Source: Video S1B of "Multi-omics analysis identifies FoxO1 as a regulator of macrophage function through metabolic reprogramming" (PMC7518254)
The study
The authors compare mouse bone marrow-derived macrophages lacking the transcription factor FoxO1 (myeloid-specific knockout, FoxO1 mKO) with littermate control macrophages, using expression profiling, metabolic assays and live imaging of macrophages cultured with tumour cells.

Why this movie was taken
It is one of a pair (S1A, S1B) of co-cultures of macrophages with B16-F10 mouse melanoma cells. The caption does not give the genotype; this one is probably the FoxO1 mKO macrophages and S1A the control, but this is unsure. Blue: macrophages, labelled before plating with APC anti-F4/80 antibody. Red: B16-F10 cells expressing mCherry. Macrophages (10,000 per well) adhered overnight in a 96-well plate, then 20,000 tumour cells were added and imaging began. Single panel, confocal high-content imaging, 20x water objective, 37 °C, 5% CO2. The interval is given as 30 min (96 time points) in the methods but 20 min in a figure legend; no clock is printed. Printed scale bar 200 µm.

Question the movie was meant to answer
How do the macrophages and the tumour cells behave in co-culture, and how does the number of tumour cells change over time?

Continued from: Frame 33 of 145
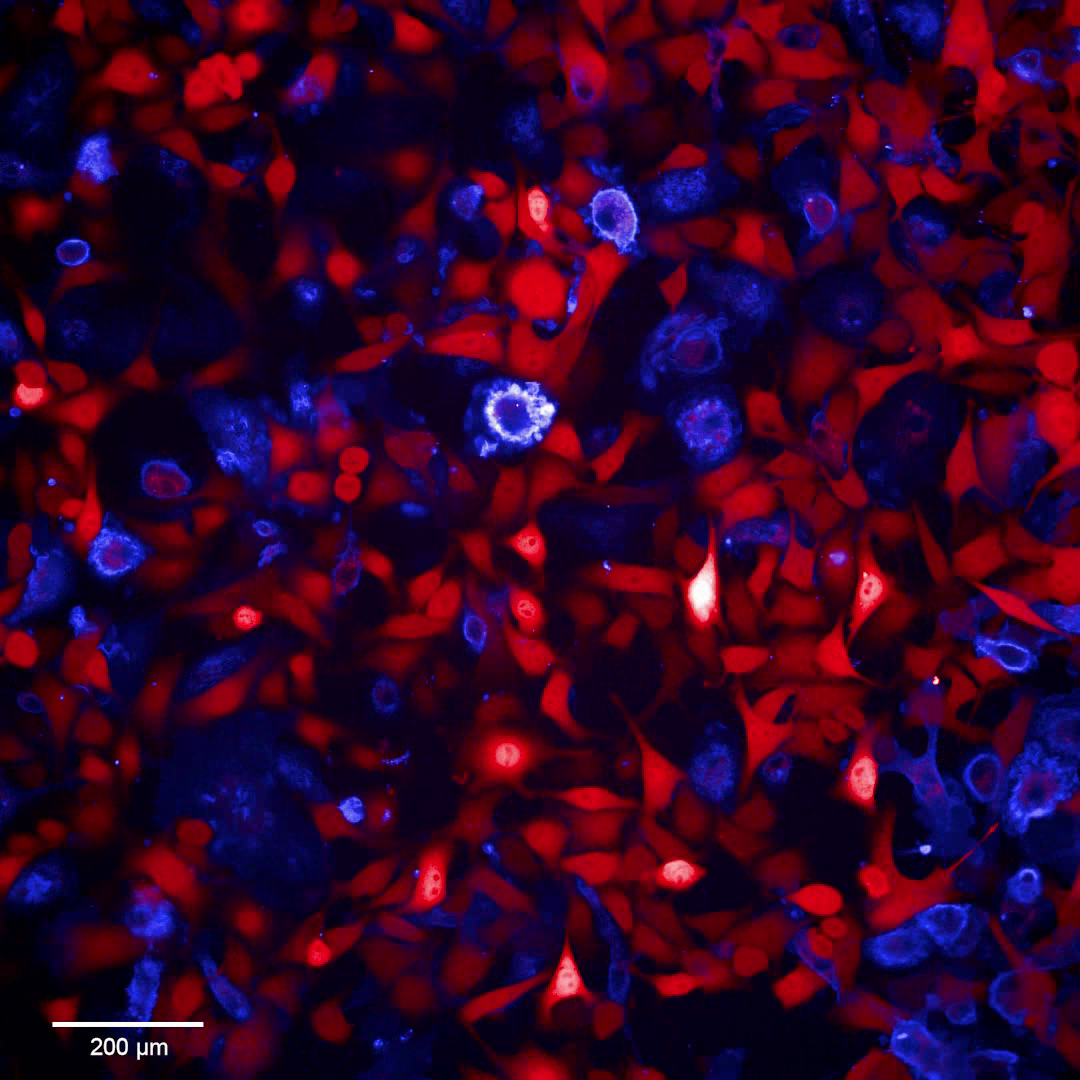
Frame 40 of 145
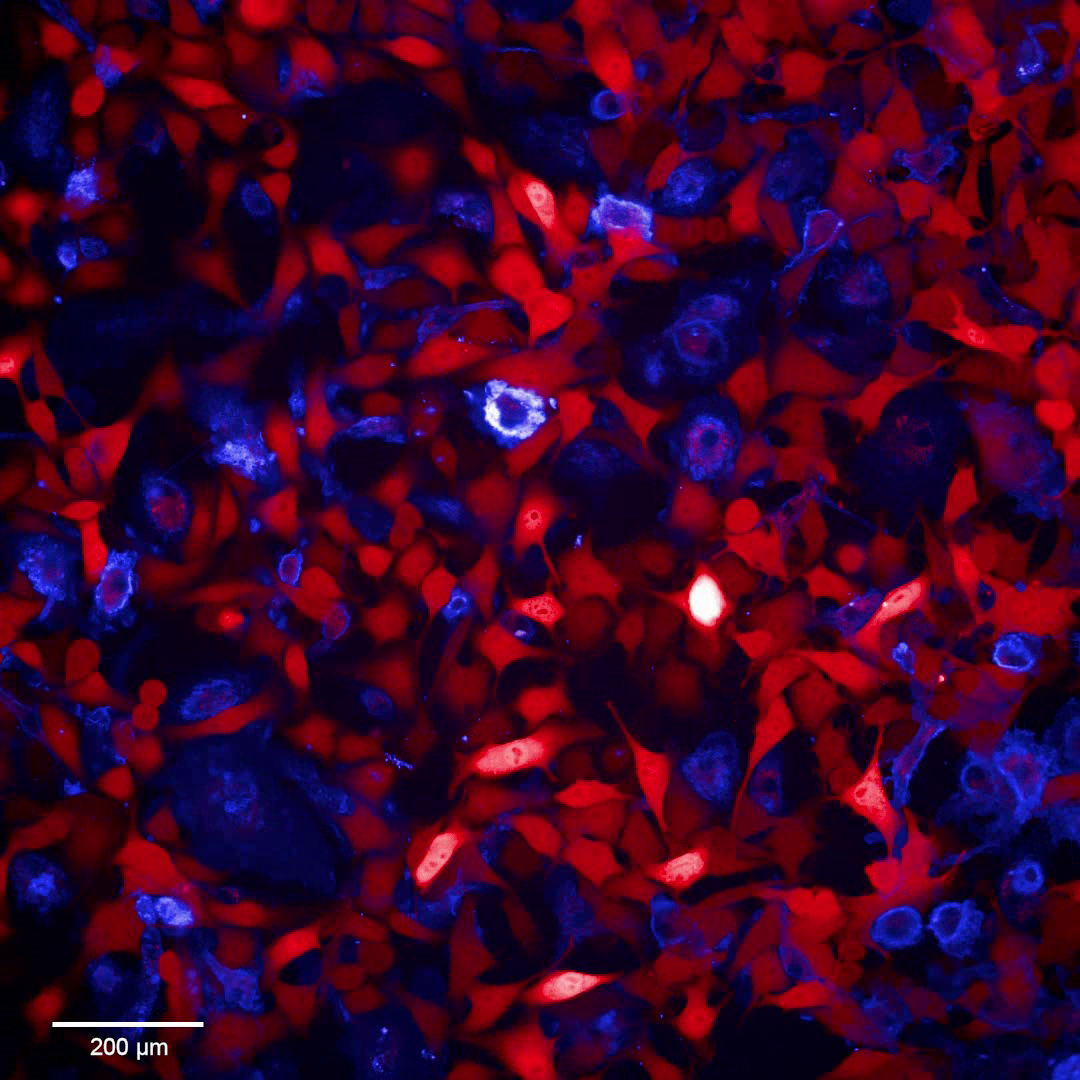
The melanoma cells are still dividing and recovering adhesion under macrophage contact, and their share of the field rises from about 35% to 42%. The large round B16-F10 cell above the brightest macrophage elongates, then becomes two adjoining cells, best read as division. The domed cell below the centre flattens into a spindle with its nucleus intact, which rules out early lethal injury and fits delayed spreading; it has not divided, so arrest remains possible. The brightest melanoma cell instead pulls in its long process and rounds up. It keeps its mCherry, arguing against membrane rupture, but mitotic entry and early injury remain possible.

Macrophages keep reshaping without visible killing. At the right, a branched one narrows into a strand along a melanoma cell, probably by actomyosin contraction, while another spreads against a bright melanoma cell, which changes shape and stays intact. The broad sheet at the lower left now shows a smoother, continuous edge, favouring one giant, flattened macrophage, though fusion remains unproven.

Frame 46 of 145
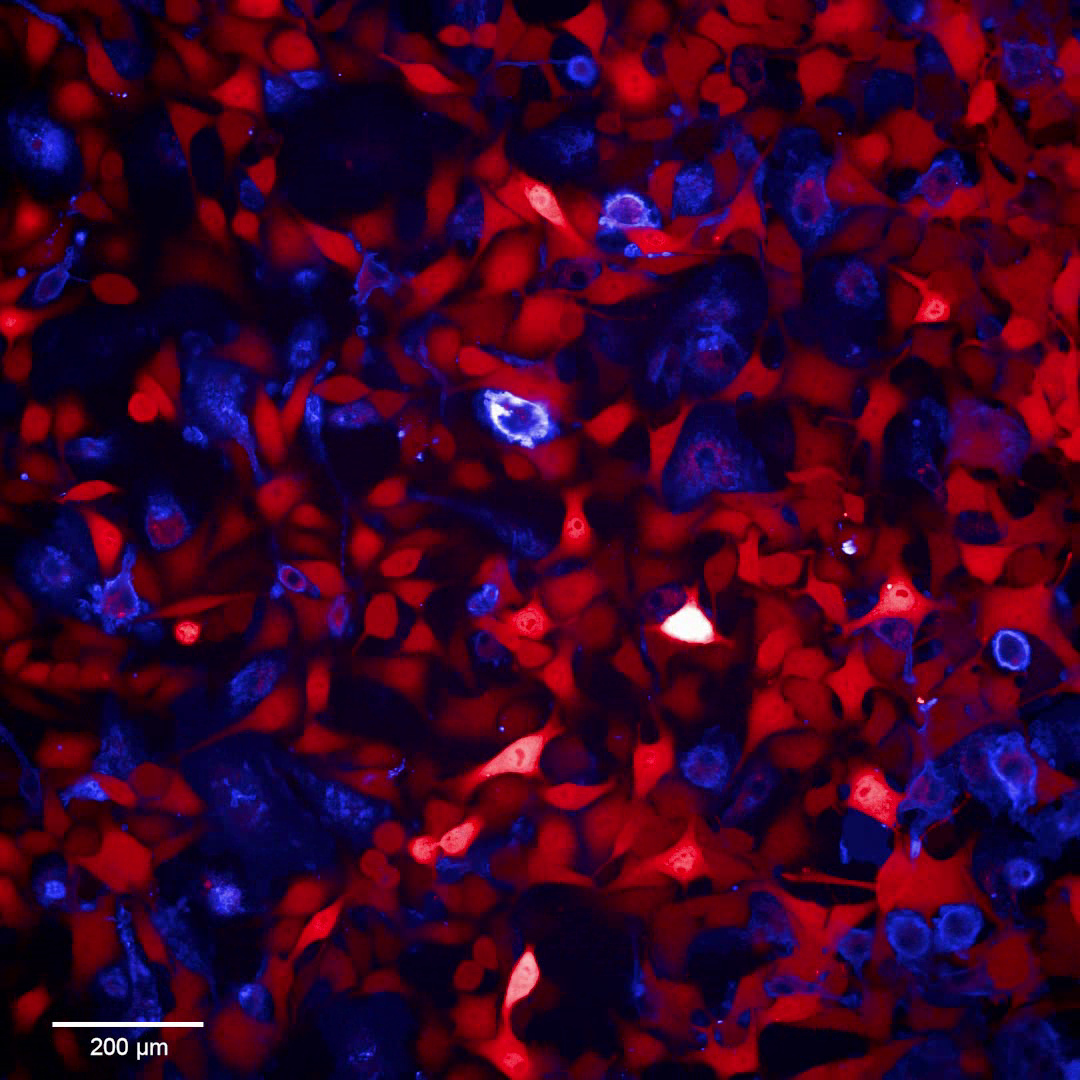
The melanoma cells continue to complete division even with macrophages pressed against them. A bright B16-F10 cell below the centre, flanked by an F4/80-positive macrophage, becomes compact and then splits into two joined daughters. Left of centre, another pair rounds up, separates and flattens into angular cells, the usual rebuilding of adhesions after mitosis. The brightest melanoma cell re-spreads into a triangle with fine processes and stays single, so its rounding was neither mitosis nor lethal injury. One small, round cell at the left with mottled mCherry does not spread, making it a candidate for early death, though no macrophage has engulfed it.

Macrophages mainly flatten. The one right of centre fans out from a compact disc, probably by Rac-driven lamellipodial growth, with F4/80 puncta around its nucleus. A dark seam now separates two F4/80 clusters in the lower-left sheet, so overlapping or abutting macrophages again look as plausible as one giant cell. Tumour density shows no clear fall over roughly 1.3 to 2 h.

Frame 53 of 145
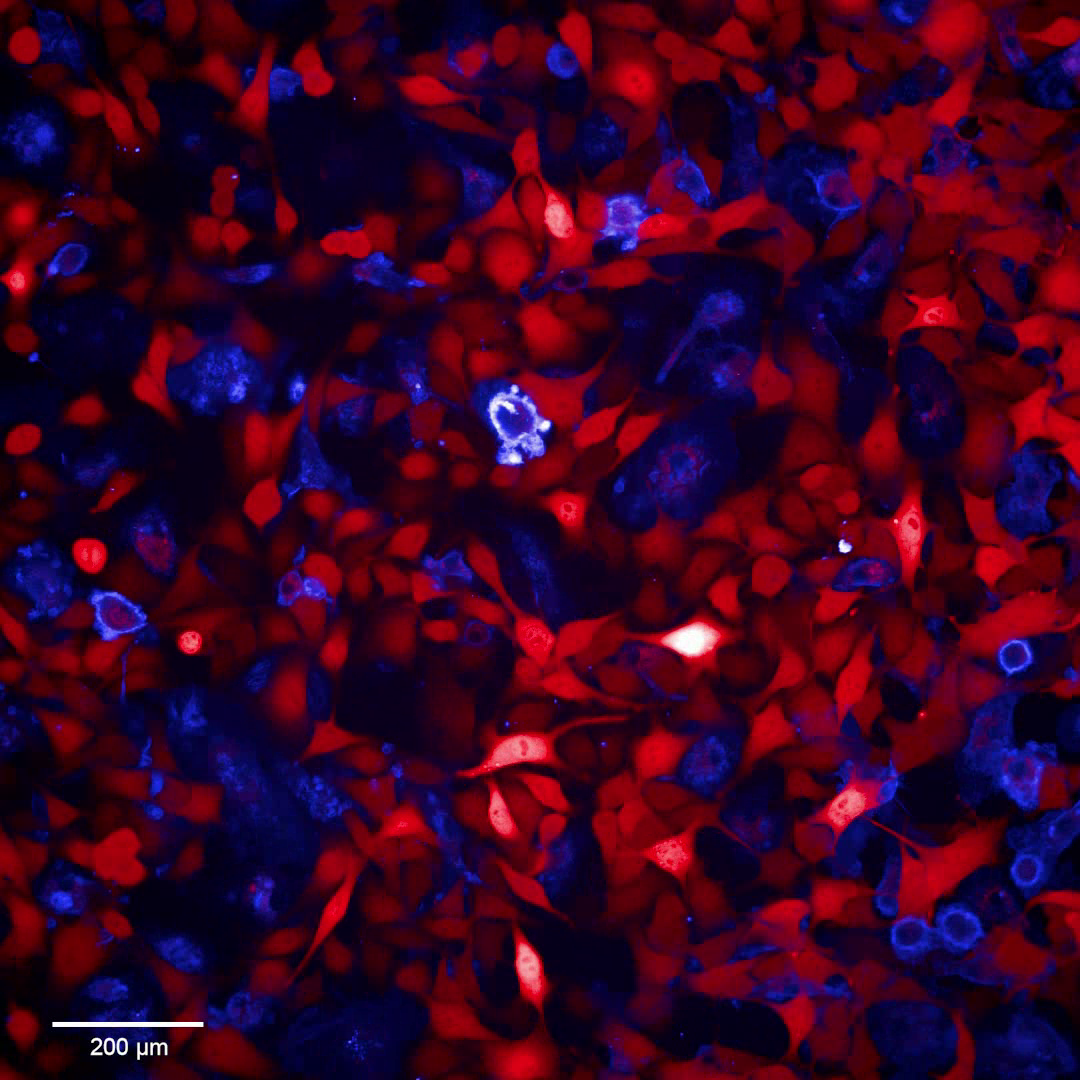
The melanoma cells keep dividing and re-spreading, and macrophage contact still leaves them intact. The joined daughters below the centre separate, and by now one is probably the spindle beneath the large bright cell. A pair of round cells left of the upper centre also looks newly divided. Near the left edge, a B16-F10 cell has become round and bright, possibly on entering mitosis. The brightest melanoma cell changes from a triangle to a spindle, so it is still building polarised adhesions. The small mottled cell stays round and is not engulfed, which keeps early death possible.

The brightest macrophage extends a lobe, holds it for several time points, then draws it back with no visible uptake. The branched macrophage at the left becomes compact, probably by actomyosin contraction. Above right of centre, a macrophage with a straight tail appears within the broad sheet, favouring overlapping cells there over one giant cell.

Tumour cells hold a steady share of the field, about 43%, so these divisions do not yet add covered area. About 31 imaging intervals have passed, roughly 10 to 15.5 h.

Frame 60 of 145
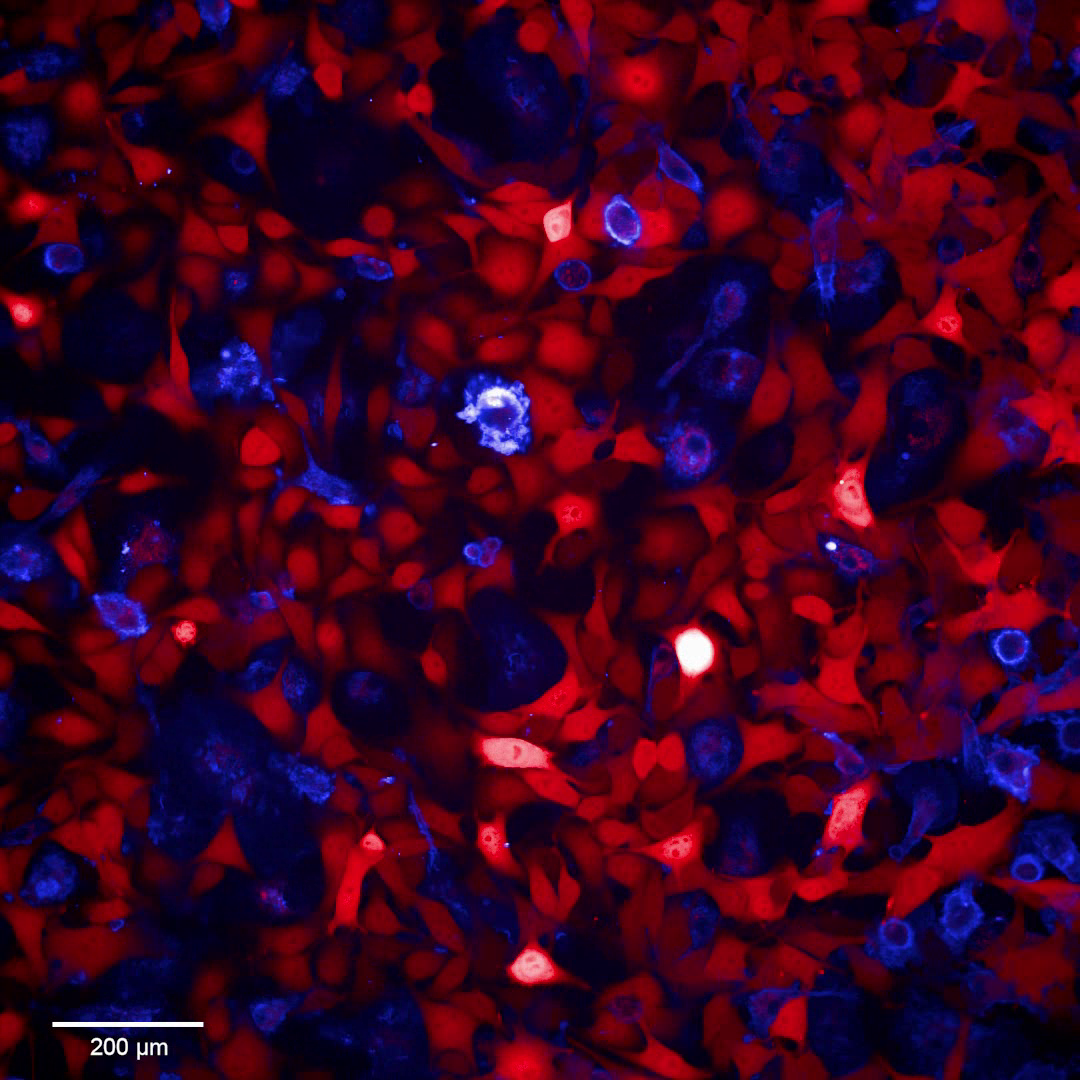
The melanoma cells are still cycling beside macrophages. Next to a rounded macrophage, below the brightest tumour cell, a B16-F10 cell rounds up, splits into two joined daughters by the next time point, and the daughters then start becoming angular. The round, bright cell near the left edge also becomes a pair, so the suspected mitotic entry was right. The brightest melanoma cell draws in its processes and rounds up over several time points; it re-spread after an earlier rounding, so mitosis, injury or another reversible detachment all remain possible. The small mottled cell is still round and not engulfed.

Macrophages are redistributing their spread area. One below the centre broadens into a smooth-edged, thin cell bordered by tumour cells, strengthening the view that such gaps hold flat macrophages, while one right of centre becomes compact around its probable nucleus, probably by actomyosin contraction. The brightest macrophage exchanges its lobe for ruffles around its edge, with no visible uptake. Tumour density shows no clear fall.

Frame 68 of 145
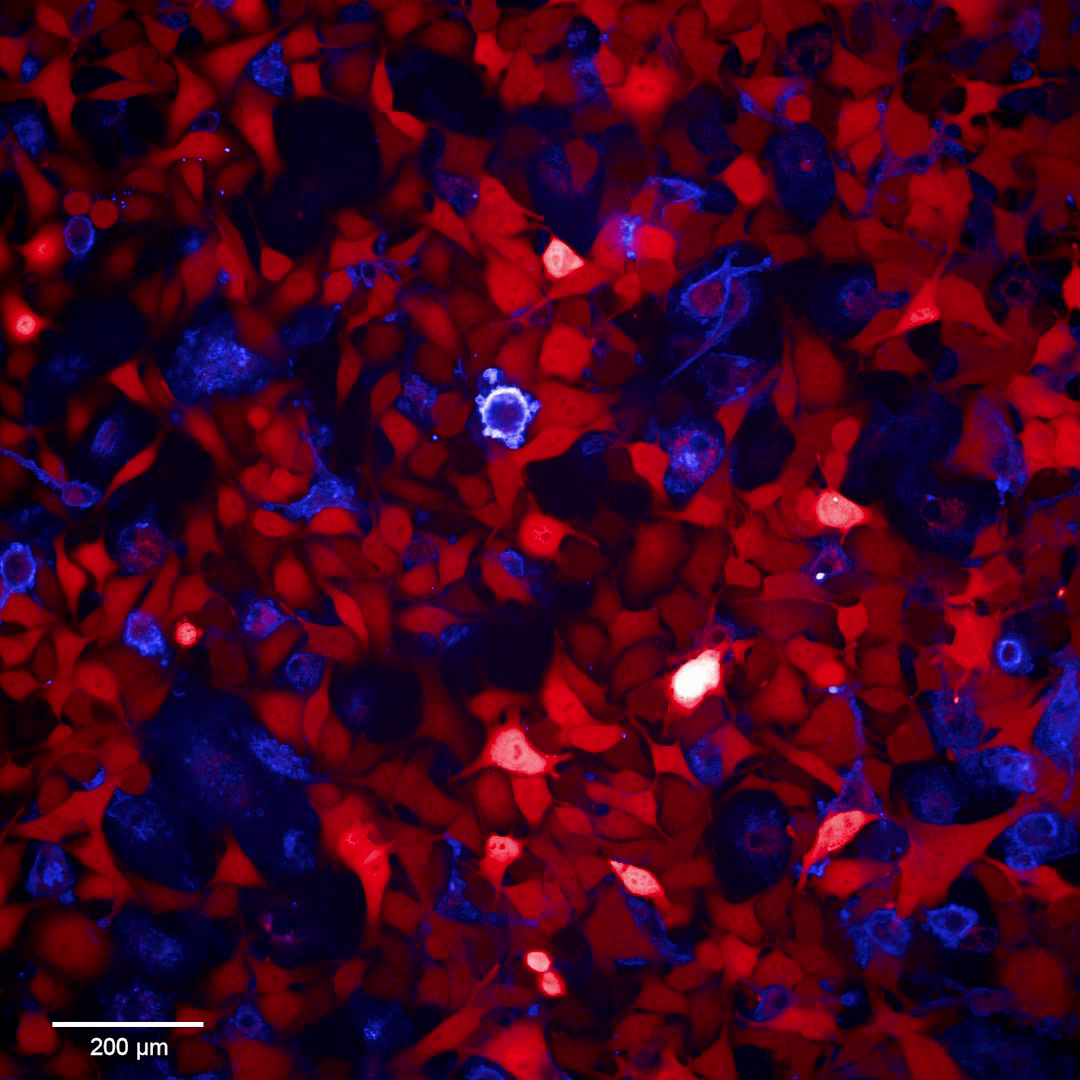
The melanoma cells are still dividing in a crowded layer, which grows from about 45% to 51% of the field. Near the lower edge, a bright, triangular B16-F10 cell becomes two small, round, joined cells between consecutive distinct images, so rounding and division were too quick to be caught separately; a skipped image probably makes this gap two intervals, 40 to 60 min. The brightest melanoma cell re-spreads from a ball into a tapered spindle, then shortens into a lumpy body, still single and full of mCherry. Its second recovery argues against mitosis and membrane rupture, and fits repeated partial detachment. The small mottled cell remains round and uneaten, even with a macrophage close by.

Macrophages keep changing form. The one left of centre flattens into a broad sheet with scattered F4/80 puncta, and a round one above right of centre loses its smooth rim. The brightest exchanges ruffles for a tight rim with rounded knobs; this could be cortical contraction with blebbing, or possibly early stress. I see no convincing engulfment.

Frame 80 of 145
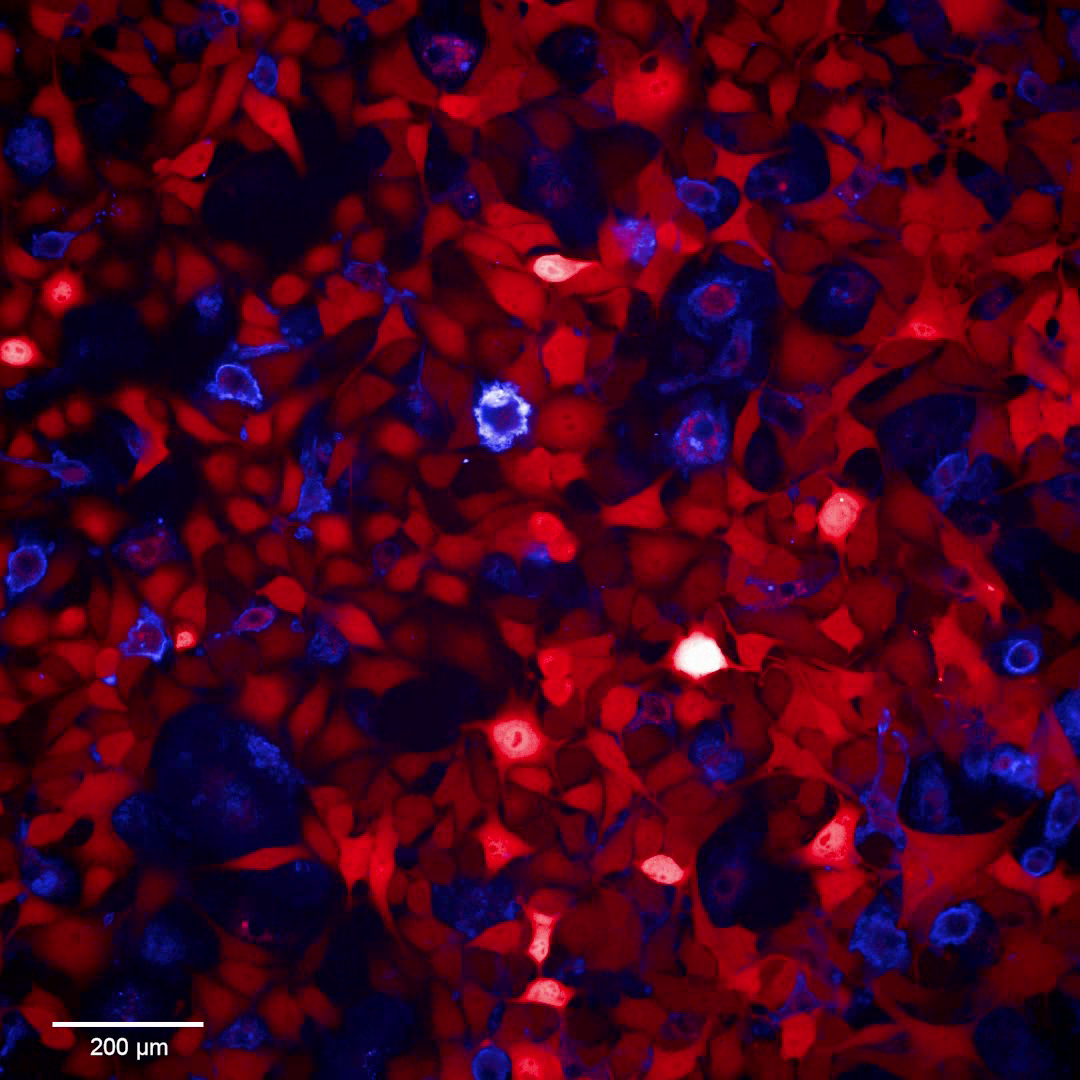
The melanoma cells are still completing mitosis within a crowded layer, now about 55% of the field. Above the large bright B16-F10 cell below the centre, one cell rounds up, then becomes two round daughters, each crossed by a dark band where condensed chromosomes probably exclude mCherry; they remain joined. Another cell further up, touching a macrophage, rounds up, becomes two-lobed and is probably dividing too. The pair near the lower edge has separated, and one daughter has stretched into a spindle, so both survived division and rebuilt adhesion. The brightest melanoma cell again alternates between angular and round without dividing.

The brightest macrophage replaces its knobs with a ruffled fringe, which weakens the early-stress reading. The sheet left of centre contracts into a compact, rimmed cell, showing that extreme flattening is reversible. A macrophage crawls in from beyond the upper edge already loaded with mCherry specks, probably ingested debris, so its uptake happened out of view. F4/80 label is weakening across the macrophages, as expected when a single dose of antibody is internalised, degraded or bleached. The small mottled cell changes outline but remains uneaten beside its macrophage.

